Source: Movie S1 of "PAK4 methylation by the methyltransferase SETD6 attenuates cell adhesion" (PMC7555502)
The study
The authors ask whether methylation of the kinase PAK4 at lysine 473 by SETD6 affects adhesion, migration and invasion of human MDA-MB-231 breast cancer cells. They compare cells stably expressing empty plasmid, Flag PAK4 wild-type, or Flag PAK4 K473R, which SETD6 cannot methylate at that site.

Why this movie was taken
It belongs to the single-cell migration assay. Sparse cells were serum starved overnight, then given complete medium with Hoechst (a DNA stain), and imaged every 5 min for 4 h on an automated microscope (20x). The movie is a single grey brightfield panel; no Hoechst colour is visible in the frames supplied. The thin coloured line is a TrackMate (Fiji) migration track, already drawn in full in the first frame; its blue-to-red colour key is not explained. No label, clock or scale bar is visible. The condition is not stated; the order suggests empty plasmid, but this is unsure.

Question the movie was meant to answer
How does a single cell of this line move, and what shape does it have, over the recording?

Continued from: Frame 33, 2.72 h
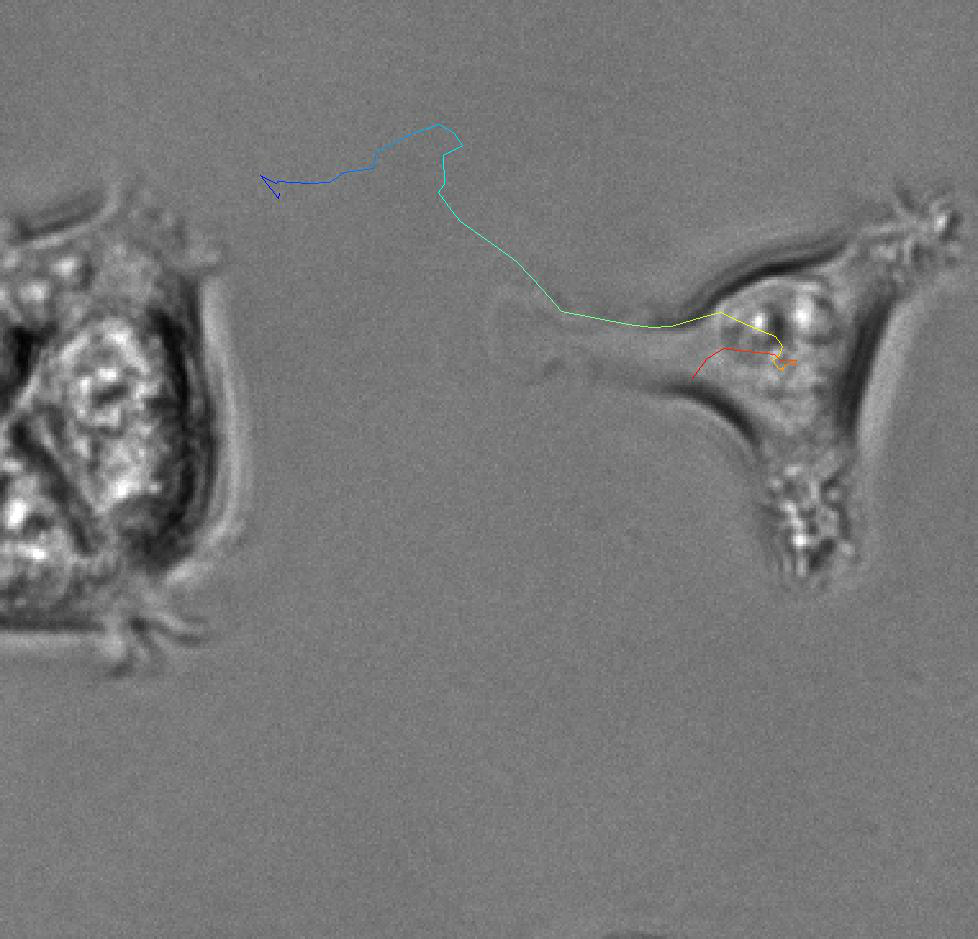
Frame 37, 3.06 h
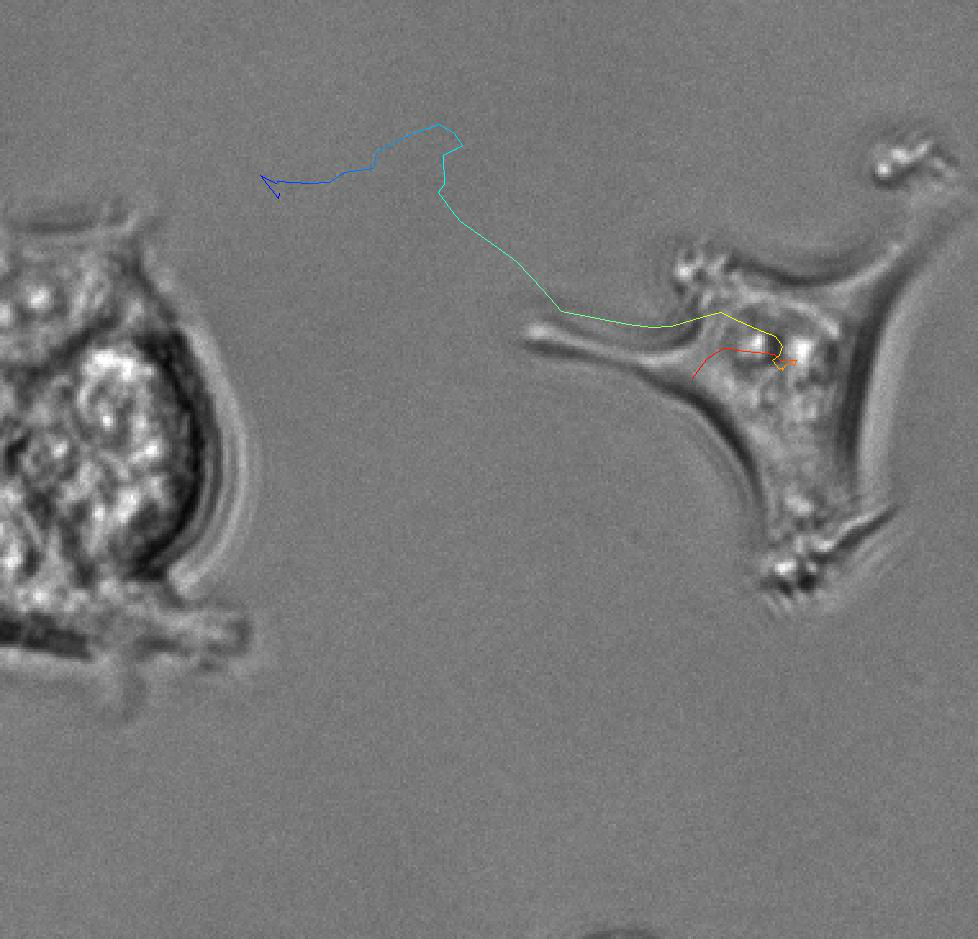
The cell stalls as its pulls come into conflict, because its rear sheet proves short-lived and no single front takes over. The sheet folds into a ruffled knob by 2.81 h, then loses its ruffles and thins. By 3.06 h only a slender process remains, drawn slightly inward, so protrusion has probably given way to tension there.

The front corner on the former flank-arm side stretches into a thin arm reaching the field edge, with a curled ruffle near its end. The other corner's ruffle compacts, then sends a ridge sideways by 3.06 h. A fourth ruffle erupts near the nucleus at 2.98 h and spreads, probably a new patch of actin assembly. The paired nuclear spots make no further progress away from the clump. They creep toward the corner opposite the former flank-arm side at less than half their earlier pace and tilt slightly, so the pulls are probably close to balanced, with that corner slightly ahead.

In the clump, the nearest cell's straight margin bows outward as its upper corner pulls back, suggesting adhesion release and partial rounding. Its lower protrusions keep cycling between fingers and a blunt lobe; mitosis is not evident.

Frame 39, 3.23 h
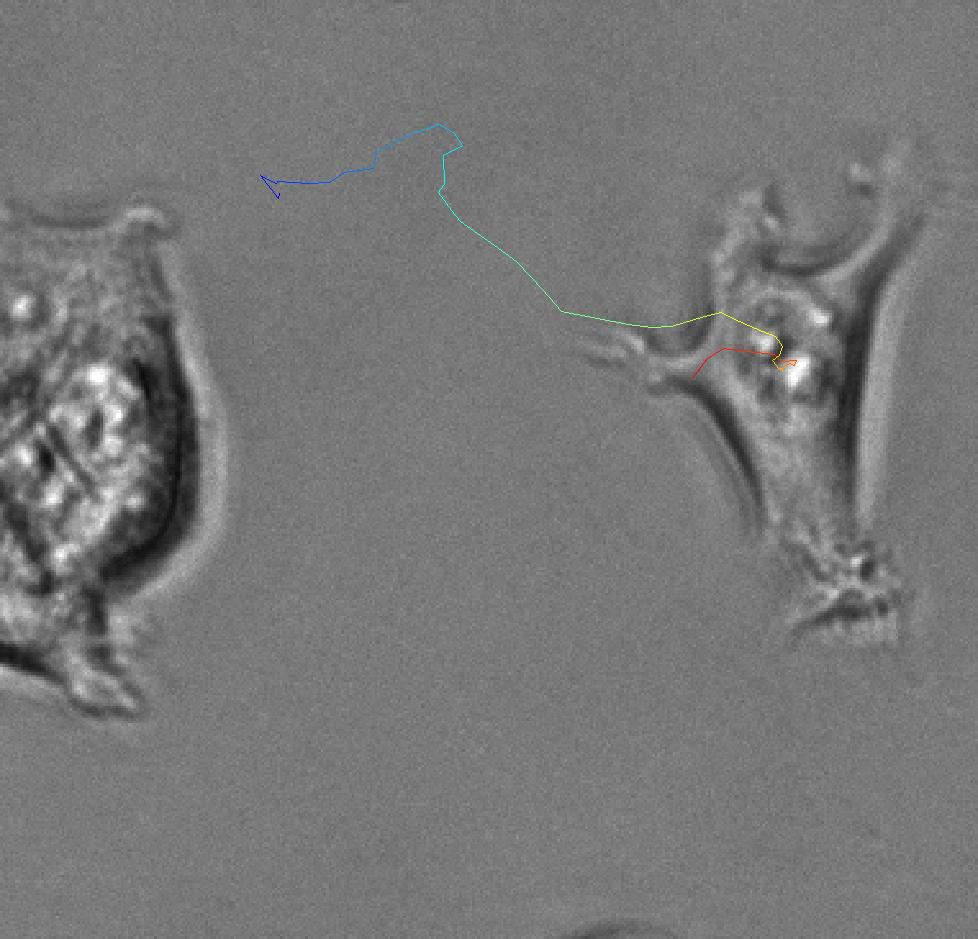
The cell stays stalled as it rebuilds its competing ends rather than choosing a direction. The ruffle near the nucleus grows outward into a thick, ragged lobe, so the actin assembly begun there at 2.98 h has persisted and made a true fourth protrusion. The front corner opposite the former flank-arm side spreads ridges to both sides by 3.15 h, then reaches farther out as a folded fan.

The other two ends lose reach. The rear process shortens slowly to 3.15 h, then faster, probably as adhesions yield to actomyosin tension, yet its tip splays into faint fingers, so protrusion has restarted there. The far arm's curled ruffle shrinks and its outer part thins, suggesting a weakening front. The paired nuclear spots barely advance but tilt further, and a third spot appears beside them, fitting nuclear rotation, perhaps with a focus change.

In the clump, the nearest cell's bulging margin draws back and flattens as its upper corner widens and its lower lobe narrows, then splays. This reversal weakens my 3.06 h suggestion of rounding.

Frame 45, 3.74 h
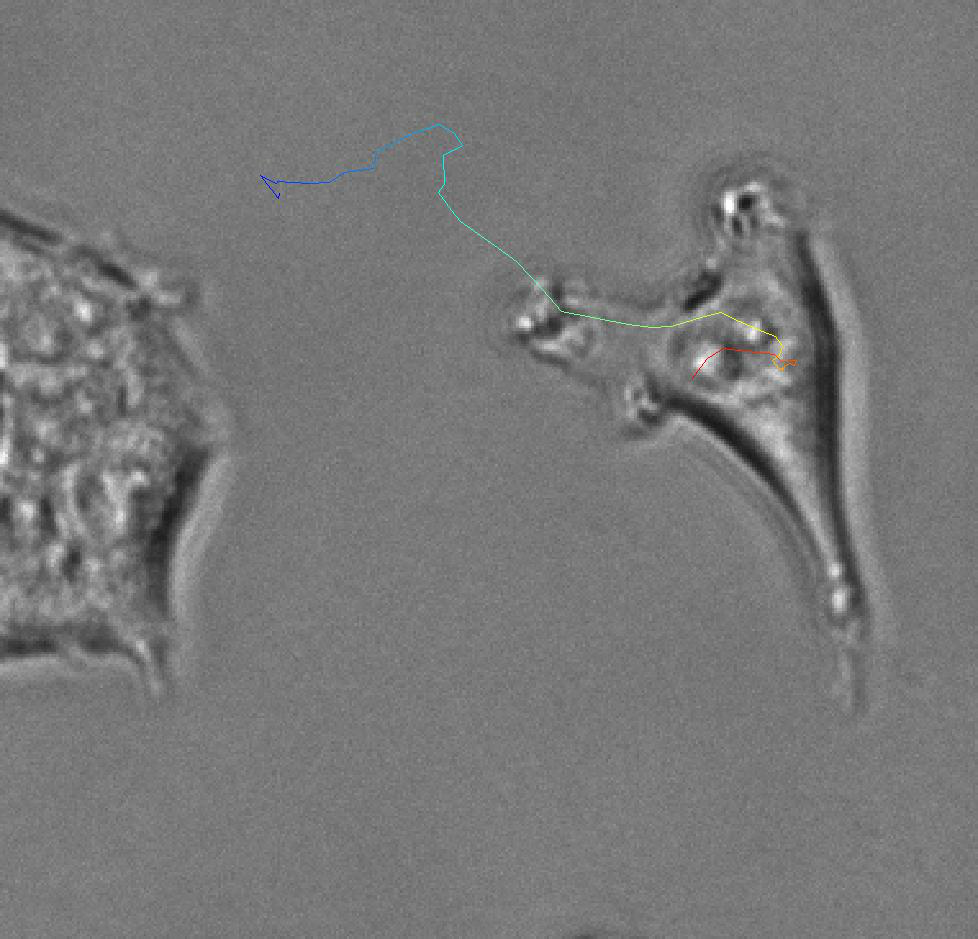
The cell breaks its stall by reversing: the process facing the clump becomes the main front, and both former front corners lose their hold. That process grows rapidly to a ruffled tip by 3.32 h and fans out by 3.40 h, then thins and draws back. From 3.66 h it broadens at its base and sprouts several ruffles, probably as Rac-driven actin assembly spreads and new adhesions form.

The far arm retracts to a smooth knob by 3.57 h and is gone by 3.74 h, leaving a straight, taut edge. The opposite corner still ruffles at 3.66 h, then tapers within about 5 min to a thin tail, probably held by residual adhesions. In those same 5 min the nucleus makes its first large shift toward the clump, as expected if the lost ends had been holding it back; which came first is not resolved. The fourth protrusion was not steady: it nearly collapsed by 3.40 h, re-erupted by 3.57 h, and is now a compact, refractile knob.

A round, vacuole-like ring sits just behind the opposite corner's ruffles at 3.32 h and is gone by 3.40 h. It could be a macropinosome, since ruffles can close into large vesicles (PMC9012786), or a loose particle overhead.

In the clump, the nearest cell loses its thick, dark margin and flattens into angular corners, suggesting respreading. The two cells remain separated.

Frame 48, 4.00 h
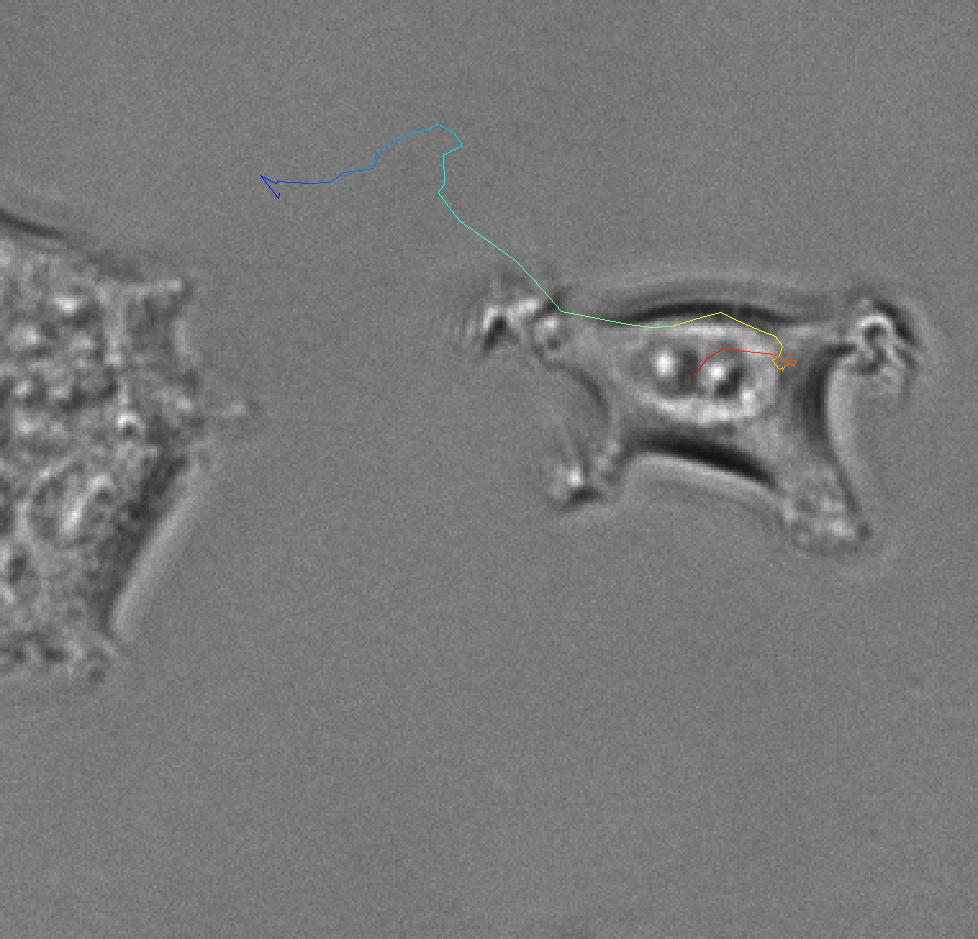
The cell ends the recording still changing direction: it releases its tail and carries its nucleus toward the clump, then protrudes at all four corners. The tail shortens slightly by 3.83 h and snaps back to a short corner by 3.91 h, as expected if adhesions failed under actomyosin tension. By 4.00 h that corner spreads into a granular lobe, so protrusion has restarted there.

The fourth protrusion collapses. The formerly taut edge opposite the clump kinks, then throws out a ruffle that curls by 4.00 h, probably from new actin assembly. The front facing the clump ruffles widely, then narrows, and a second knob extends beside it. The nucleus slows and its paired spots swing level, so the 3.74 h reversal did not settle polarity.

The track's far end now lies between those spots, supporting nuclear tracking. Its net length is about half its path, which fits motile but only moderately persistent migration.

In the clump, the nearest cell extends a thin spike toward this cell without contact.

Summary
This MDA-MB-231 cell migrates as a mesenchymal cell: it ruffles at several ends, pulls its nucleus toward those that hold, and withdraws those that fail. Actin assembly, integrin adhesion and actomyosin contraction probably drive these steps, but none was labelled.

The cell starts elongated (0.00 h), loses its crinkled end by 0.51 h, and crawls with two rival fronts. From 1.19 to 1.62 h it swaps fronts and tails, with one process snapping back within about 5 min. From 1.70 to 2.38 h the long-process side dominates and the nucleus makes a fast, nearly straight advance, although the cell re-protrudes at its rear from 2.13 h. Opposing protrusions then stall it from about 2.72 to 3.57 h, at roughly a quarter of that pace. It reverses by 3.74 h, as two old fronts fail, and ends four-cornered (4.00 h). Polarity is thus repeatedly renegotiated. Neighbouring cells arrive abruptly by 0.60 h, stay active, and finish flatter and more spread.

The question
The movie answers its descriptive question clearly for this one cell, though without a scale bar it gives no absolute speed. The cell is motile and only moderately persistent: from the drawn track, net displacement is roughly half the path length. Its shape cycles from spindle (0.00 h) through a branched, four-ended form (1.19 h), a compact form (1.96 h), a forked, tailed form (2.38 h) and a three-pointed form (2.72 h) to four-cornered (4.00 h). The nucleus lies at the track's start at 0.00 h and its end at 4.00 h, so the track follows it.

The movie does not show whether PAK4 K473 methylation affects migration. The construct is unstated, and there is one cell and no comparison.

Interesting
1. Withdrawn ends often protrude again: the old rear by 1.19 h, the flank corner by 1.53 h, the last tail by 4.00 h. It is not a rule: the rear edge that collapsed by 1.62 h stayed quiet until about 2.21 h. Released tension or freed adhesion components could trigger local Rac activity. In optogenetic work, however, local Rho-driven contraction favours Rac activity at the far side of the cell (PMC13279283), which would not predict regrowth at the same end. The sequence is clear; the cause is a guess. Rac and RhoA biosensors, myosin inhibition, or laser-cutting a tail would test it.

2. The nucleus nearly stalls when opposing ends are extended (2.72 to 3.57 h), and its three largest 5-min steps (to 1.62, 1.96 and 3.74 h) coincide with the loss of one or more ends, suggesting that a balance of pulls sets its position. Losses at 2.38 and 3.91 h brought no such jump, and 5 min frames cannot show which came first. I am moderately sure. Traction-force microscopy with nuclear tracking, or cutting one arm, would test it.

3. The neighbouring cells change from rounded, thick-edged bodies (1.19, 1.79 h) to flat, angular ones (4.00 h). They may be resettling after detachment; spreading after an unseen division is less supported. The flattening is clear, its cause is not. The Hoechst channel, earlier frames and a wider field would help, and would also show whether neighbours influence this cell's turns.

